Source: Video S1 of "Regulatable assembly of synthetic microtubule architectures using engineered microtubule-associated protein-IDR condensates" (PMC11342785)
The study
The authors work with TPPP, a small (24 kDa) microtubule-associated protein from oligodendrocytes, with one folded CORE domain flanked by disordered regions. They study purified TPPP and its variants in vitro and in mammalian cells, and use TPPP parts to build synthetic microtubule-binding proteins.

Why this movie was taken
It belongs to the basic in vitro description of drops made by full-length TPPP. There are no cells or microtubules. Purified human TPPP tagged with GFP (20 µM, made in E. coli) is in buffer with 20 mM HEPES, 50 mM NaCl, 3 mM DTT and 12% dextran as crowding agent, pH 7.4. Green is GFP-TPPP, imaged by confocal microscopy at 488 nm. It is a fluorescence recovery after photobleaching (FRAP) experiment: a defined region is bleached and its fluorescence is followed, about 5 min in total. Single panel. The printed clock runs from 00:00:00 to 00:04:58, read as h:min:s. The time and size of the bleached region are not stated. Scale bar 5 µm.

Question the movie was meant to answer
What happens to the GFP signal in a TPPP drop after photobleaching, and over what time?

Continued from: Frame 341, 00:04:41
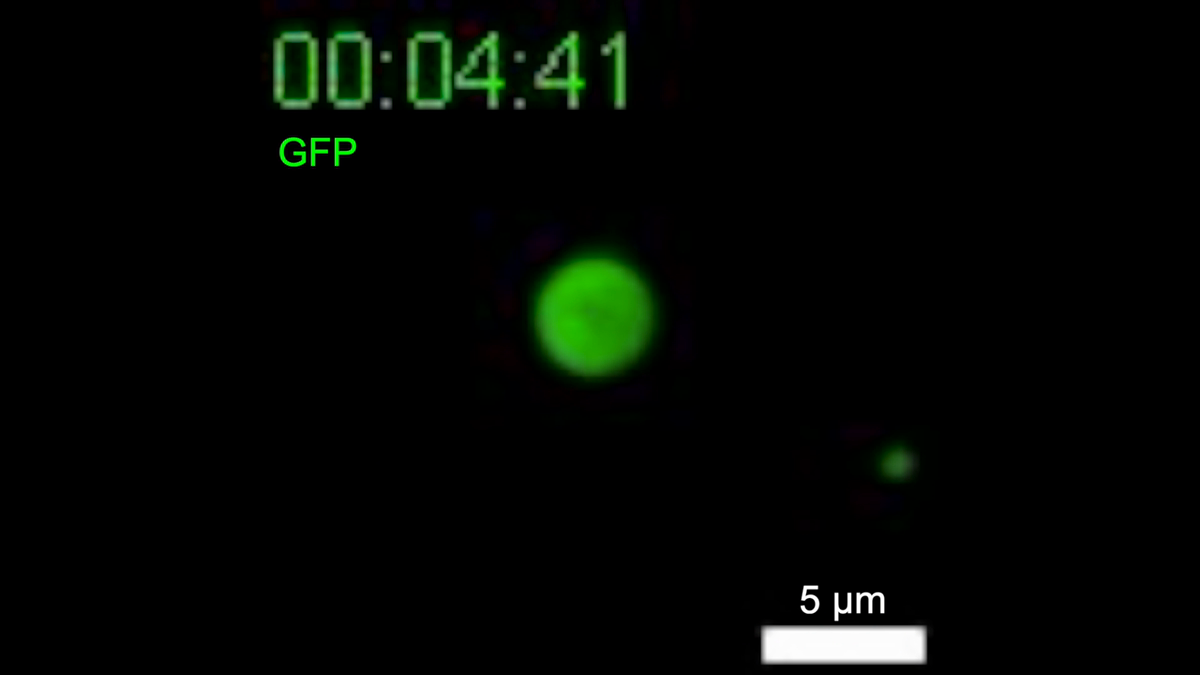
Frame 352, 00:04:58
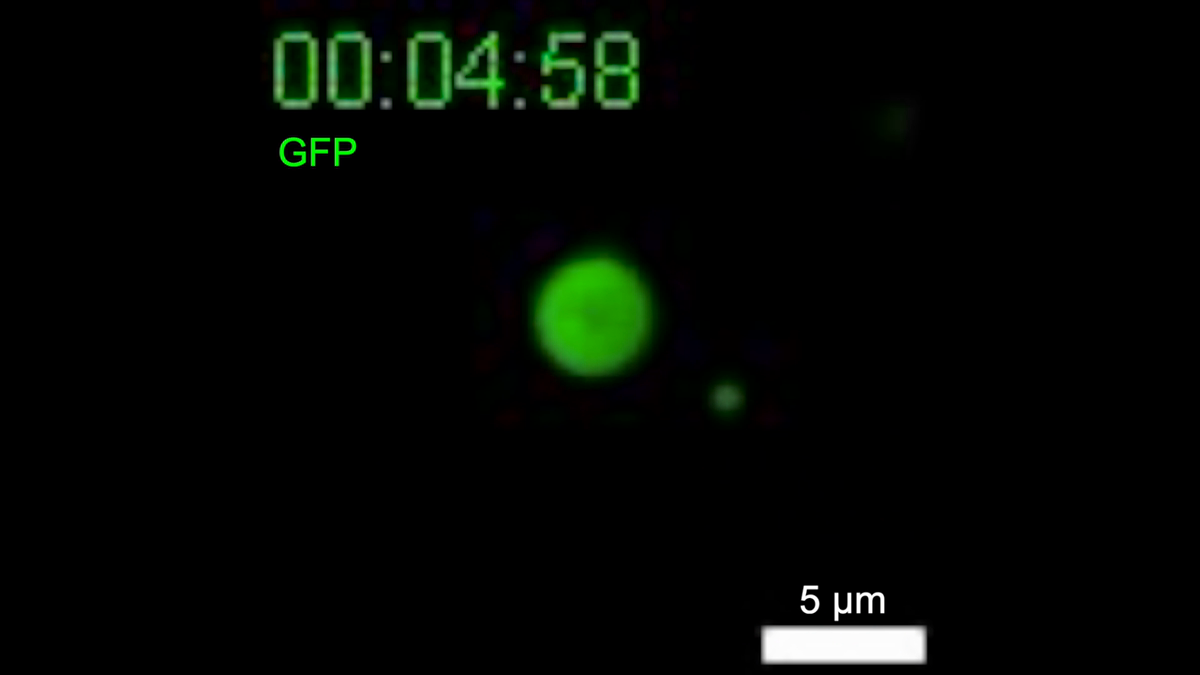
TPPP in the large drop is more evenly mixed but not uniform when the recording ends. About 296 s after bleaching, the core has reached about 65% of its pre-bleach signal and is still some 12% dimmer than the thick shell, which has lost a little signal since its peak. The remnant could be slow mixing of a lopsided bleach or a small trapped fraction, and the recording ends without deciding.

Overall, the core rises steadily through almost the whole 5 min, from about 28% to 65%, without a clear plateau. Its contrast with the shell hardly changes in the first 40 s, when the whole drop brightens together, and then declines gradually. Diffusion of roughly 0.002–0.003 µm²/s accounts for the later decline, so most TPPP appears mobile in a very viscous condensate. The whole section ends at about 82% of its original signal, so neither full return nor a trapped fraction can be read from this recording alone.

Outside, the small TPPP condensate moves about 5.6 µm (0.33 µm/s), nearly pausing before speeding toward the large drop, which fits unsteady flow plus Brownian motion. It vanishes and returns, probably through focus. It ends about 2.5 µm from the large drop, so fusion remains untested. Another faint body appears farther away in the last moments.

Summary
GFP-TPPP condenses by itself in crowded buffer into a dense, round drop about 3.5 µm across, probably held by many weak contacts. At 00:00:00 it is evenly fluorescent. By 00:00:02, bleaching has cut an off-centre core, about 2 µm wide, to roughly 28% of its signal and dimmed the rim, most on one side, without changing the drop's shape. For about 40 s the core's border does not move, while the whole drop brightens together by over a tenth. After that TPPP visibly mixes: the border creeps inward and the core rises from about half the brightness of the thick shell to 58% at 00:02:05, 67% at 00:02:55 and 88% at 00:04:58. Most TPPP therefore appears mobile in a very viscous condensate, with diffusion of roughly 0.002–0.003 µm²/s. Meanwhile, small TPPP condensates drift past in what is probably unsteady flow plus Brownian motion. None is seen fusing with the drop, which neither grows nor dissolves visibly.

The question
After bleaching, GFP-TPPP signal returns slowly and incompletely over about 5 min. The core climbs almost linearly, from about 28% of its pre-bleach level at 00:00:02 to 33% at 00:00:38, 44% at 00:02:05, 57% at 00:03:44 and 65% at 00:04:58, so about half of the lost signal has returned. Half of that observed rise is reached near 2.4 min, but with no clear plateau in the core this is not a true half-time. The whole section rises faster, from about 55% to 82%, half of it within about 1.5 min, and levels off after about 4 min. These are movie brightnesses, uncorrected for imaging bleaching or focus, and the pre-bleach drop is near the top of the display range. A precise half-time, mobile fraction or diffusion coefficient needs raw intensities and the bleach geometry. Slow recovery supports a viscous, exchanging condensate, but a small trapped fraction remains possible.

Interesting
First, the bright side of the drop gains while the core fills, from about 71% to 91% of its pre-bleach signal, and slips to 87% only in the last minute or so. In half-bleached coacervates with little exchange, internal mixing drains the unbleached half (PMC9758202), so TPPP here is probably also supplied from the dilute phase or from less bleached layers above and below. Confidence is moderate, because the first 40 s of brightening are nearly proportional everywhere, as focus could produce, and GFP can also switch back on (PMC4169462). Comparing whole-drop and half-drop bleaches, with z-stacks and a fixed control, would test this.

Second, the faint stationary specks lose about half or more of their signal in the first 35 s and nearly all by about 1.5 min, while the large drop brightens. They could be surface-bound TPPP that exchanges poorly and is bleached by imaging, or small condensates dissolving. If imaging bleaching is the cause, the drop's true recovery is larger than it looks. Confidence is low, since focus could explain it. Varying laser dose and glass coating, with z-stacks, would help.

Third, small condensates persist beside the large drop without visible fusion. Viscosity or surface charge could slow coarsening, but no contact was seen, so confidence is very low. Bringing drops together with optical tweezers at several salt concentrations and ages would measure fusion directly.

